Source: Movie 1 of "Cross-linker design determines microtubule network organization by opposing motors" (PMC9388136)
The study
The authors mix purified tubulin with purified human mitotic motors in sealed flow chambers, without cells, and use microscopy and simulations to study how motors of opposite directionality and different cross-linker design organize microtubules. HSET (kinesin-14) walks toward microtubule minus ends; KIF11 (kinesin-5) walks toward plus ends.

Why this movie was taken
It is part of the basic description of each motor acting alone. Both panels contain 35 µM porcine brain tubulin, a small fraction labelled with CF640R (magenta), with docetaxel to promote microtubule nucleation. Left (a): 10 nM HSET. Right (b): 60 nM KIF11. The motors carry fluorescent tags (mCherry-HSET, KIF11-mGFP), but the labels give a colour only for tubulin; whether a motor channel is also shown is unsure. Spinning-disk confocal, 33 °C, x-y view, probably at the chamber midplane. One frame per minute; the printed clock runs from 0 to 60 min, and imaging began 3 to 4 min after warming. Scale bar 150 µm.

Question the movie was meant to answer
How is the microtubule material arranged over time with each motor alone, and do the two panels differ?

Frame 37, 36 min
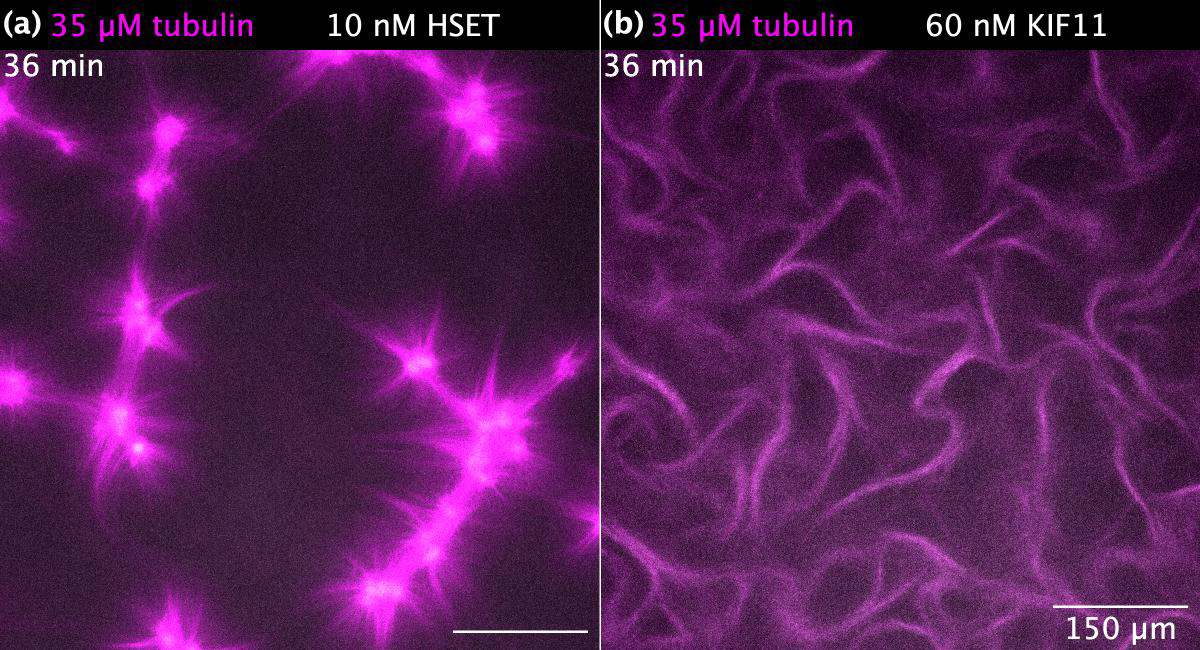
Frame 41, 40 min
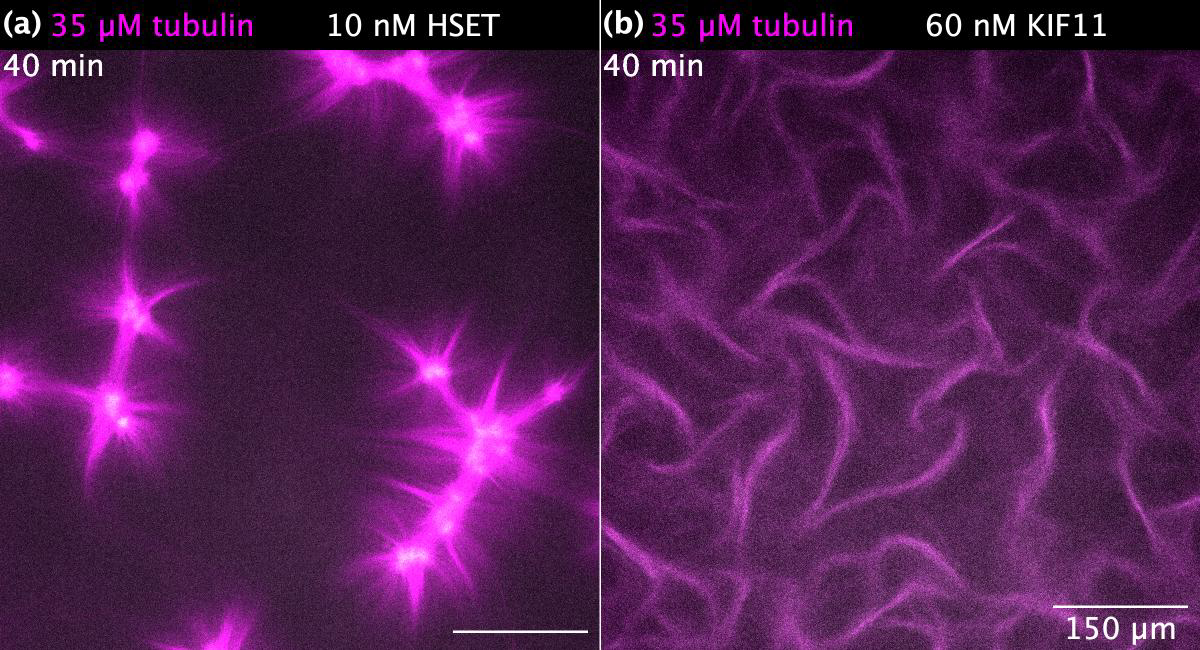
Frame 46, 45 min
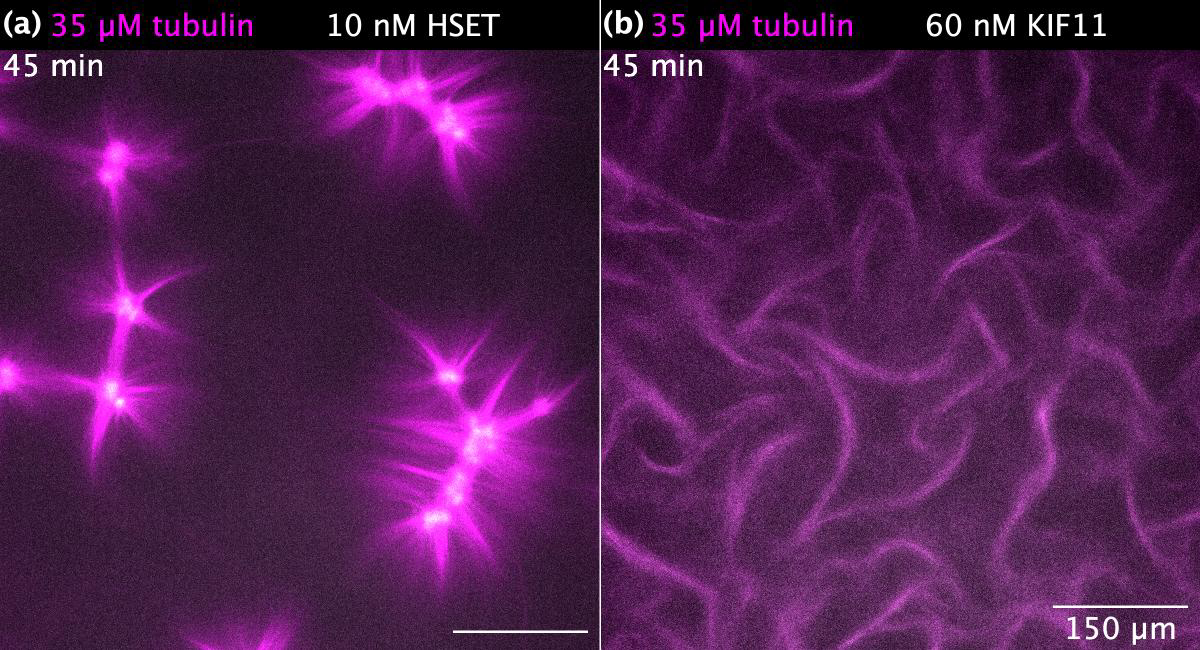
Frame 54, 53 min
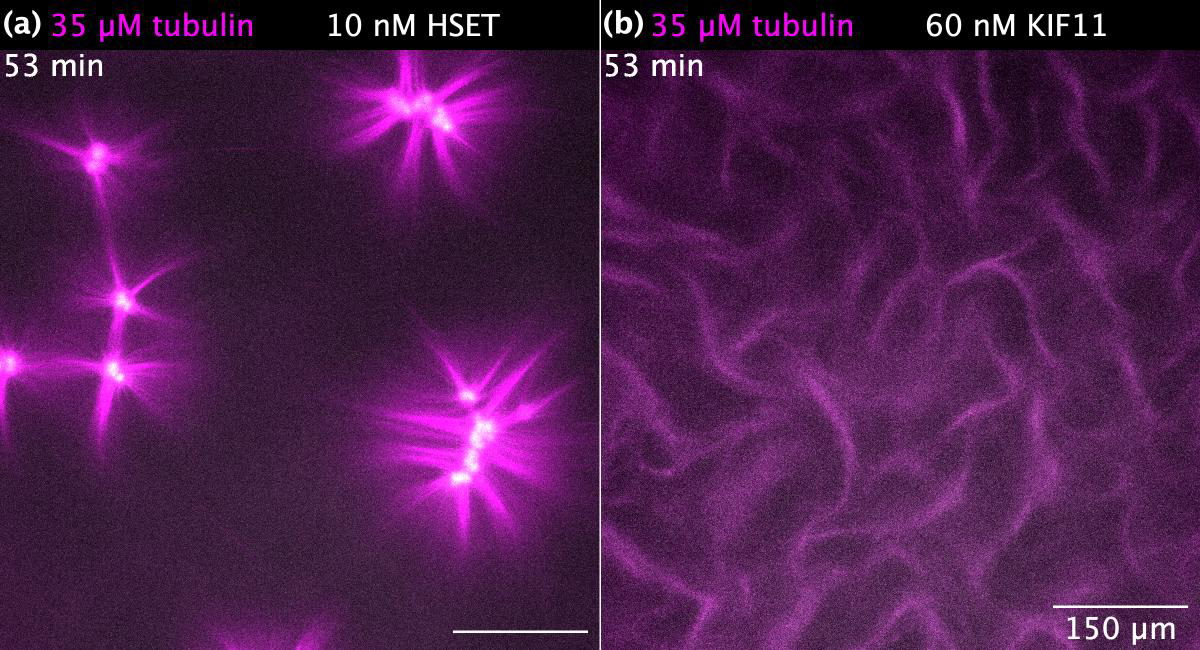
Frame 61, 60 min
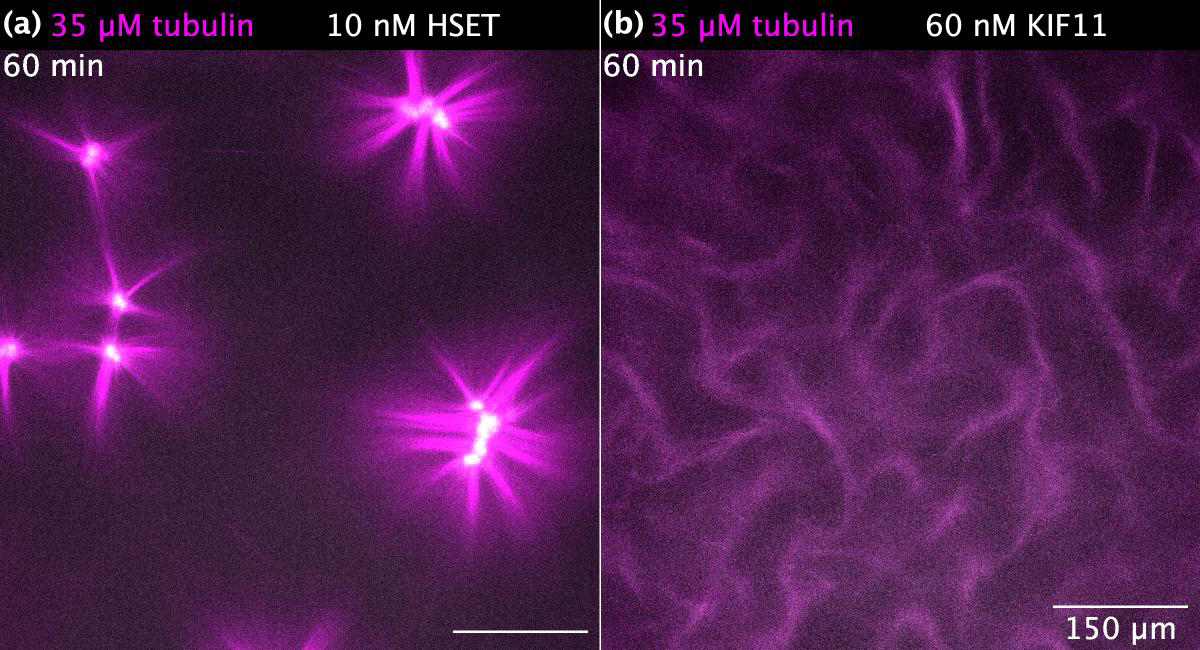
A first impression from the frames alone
HSET-rich cores crowd into a row but do not fuse, leaving a multi-core aster. Frames: tubulin blends into one axis, yet the HSET signal stays in several bright centres that approach, brighten and form a short bar by 60 min. The neighbouring aster also keeps two or more centres. The pair that joined in tubulin at 26 to 29 min still had two motor centres. Established: minus-end gathering alone would favour merging into one pole. Inference: each core may be a jammed, polarity-sorted cluster that its neighbours can approach but not enter, through steric exclusion or because parallel filaments offer no productive sliding. The size of such a core could set a limit on pole focusing by kinesin-14 alone.

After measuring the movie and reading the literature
Aster cores slow down as they touch
Bright clusters of the motor HSET keep drawing together for an hour, but all four very close pairs that I measured slowed as they closed in, and the movie is too blurred and too short to show whether touching clusters fuse or stay separate.

HSET collects microtubule minus ends, so bright HSET spots mark aster centres. The first reader saw the spots crowd into a row without fusing and suggested that each core is jammed against the next.

What cannot be decided comes first. The test needed for fusion, a movie in which two separate cores can still be told apart at contact, is not available here. In profiles, three of three tracked clusters turn into a single peak, two of them intermittently. But simulated pairs of this width look like one peak at 8 µm, and a two-spot fit still gives two balanced spots 7 to 10 µm apart in all three at the end. That could be two touching cores or one elongated core. I withdraw my earlier statement that they fused. "Do not fuse" is unproven too, because nearly all distances were still falling when filming ended.

The row itself is real. HSET lies in the unsaturated green channel and forms a bar with one detached core at 60 min. Maxima in the main aster fall from 15 to 5-6.

The rates are informative. The end cores close from 208 to 60 µm at 6.1 and then 6.4 % per minute, so the network as a whole had not stalled. Yet all four close pairs measured slow in the second half of their record, for example from 4.4 to 2.4 and from 8.8 to 3.5 % per minute, and end 7 to 16 µm apart. The hub-to-bottom distance slows as well, from 8.2 to 5.4, while the top core speeds up toward the hub, from 5.3 to 9.2. So slowing at close range is seen in this one field. Its cause is untested: packing, unproductive parallel sliding, finite core size and blur all remain.

Microtubules in this mix average about 33 to 44 µm, longer than these gaps, so the arrays of neighbouring cores should interpenetrate; that is inference.

The paper says of this movie that touching asters fused, prints the bar in Fig. 1B and multi-lobed HSET clusters in Fig. 2C, and reports failed fusion only with KIF11 present. Foster and colleagues already describe coalescing asters with a packing limit, driven by dynein; merger speed proportional to separation is known for Ncd. What remains new is small: a measured slowing in four HSET pairs from one field, with no HSET-only movie to repeat it.

I favour unfinished coalescence at about 65 % and lasting close-range resistance at about 25 %. A longer, unsaturated, higher-magnification recording with two HSET colours would decide.

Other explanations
1. Close-range resistance that keeps cores distinct for much longer (steric packing or unproductive parallel sliding; the first reader's idea): about 25 %. For: 4 of 4 close pairs slow, 3 of 3 clusters stay elongated. Against: most pairs were still closing; a doublet is not separable from one elongated core; no test separates packing from lack of sliding. The packing idea is already in Foster et al..
2. Blur, finite core size or clipping makes the slowing look larger than it is: about 10 %. For: the slowing appears near the resolution limit (8-10 µm). Against: one pair slows at 16-28 µm; the top core is unclipped; the fit recovers simulated 6-13 µm separations.
3. Cores at different depths overlapping in projection: not excluded, no z-stack. Fig. 1B x-z shows asters centring in the chamber.

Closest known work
Nearest: PMC4764591 Foster 2015 (opened by keyword): asters coalesce and networks of aster cores contract to a density set by steric packing. Same: approach of minus-end cores and slowing. Differs: dynein in frog extract.
PMC10014072 (opened by keyword): merger speed rises linearly with separation for kinesin-1, Ncd and Kif11; light-induced mergers.
PMC9835929 (opened by keyword): merging kinesin-4 asters give elongated worm-like cores; different motor, motors at filament tips.
PMC9388136 (source, opened): same movie, states fusion, no measurement of it.
PMC6037785 and PMC6198040, opened by keyword: HSET asters; nothing on core merging in the passages returned.
Left as new: only the measured close-range slowing of purified HSET cores, 4 pairs in one field.

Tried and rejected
My first conclusion that three clusters fused: withdrawn, because single peaks arise at the resolution limit and the two-spot fit keeps two balanced spots. My claim that contraction did not slow: kept for the end-to-end distance only. A fitted plateau in overall length: unstable, 7.5 or 13.4 µm by window, although overall length does slow from 7.2 to 4.0 %/min. Bar width after 56 min: the detached core joins the mask and pixels clip. Five literature searches: no report of non-fusing kinesin-14 cores.

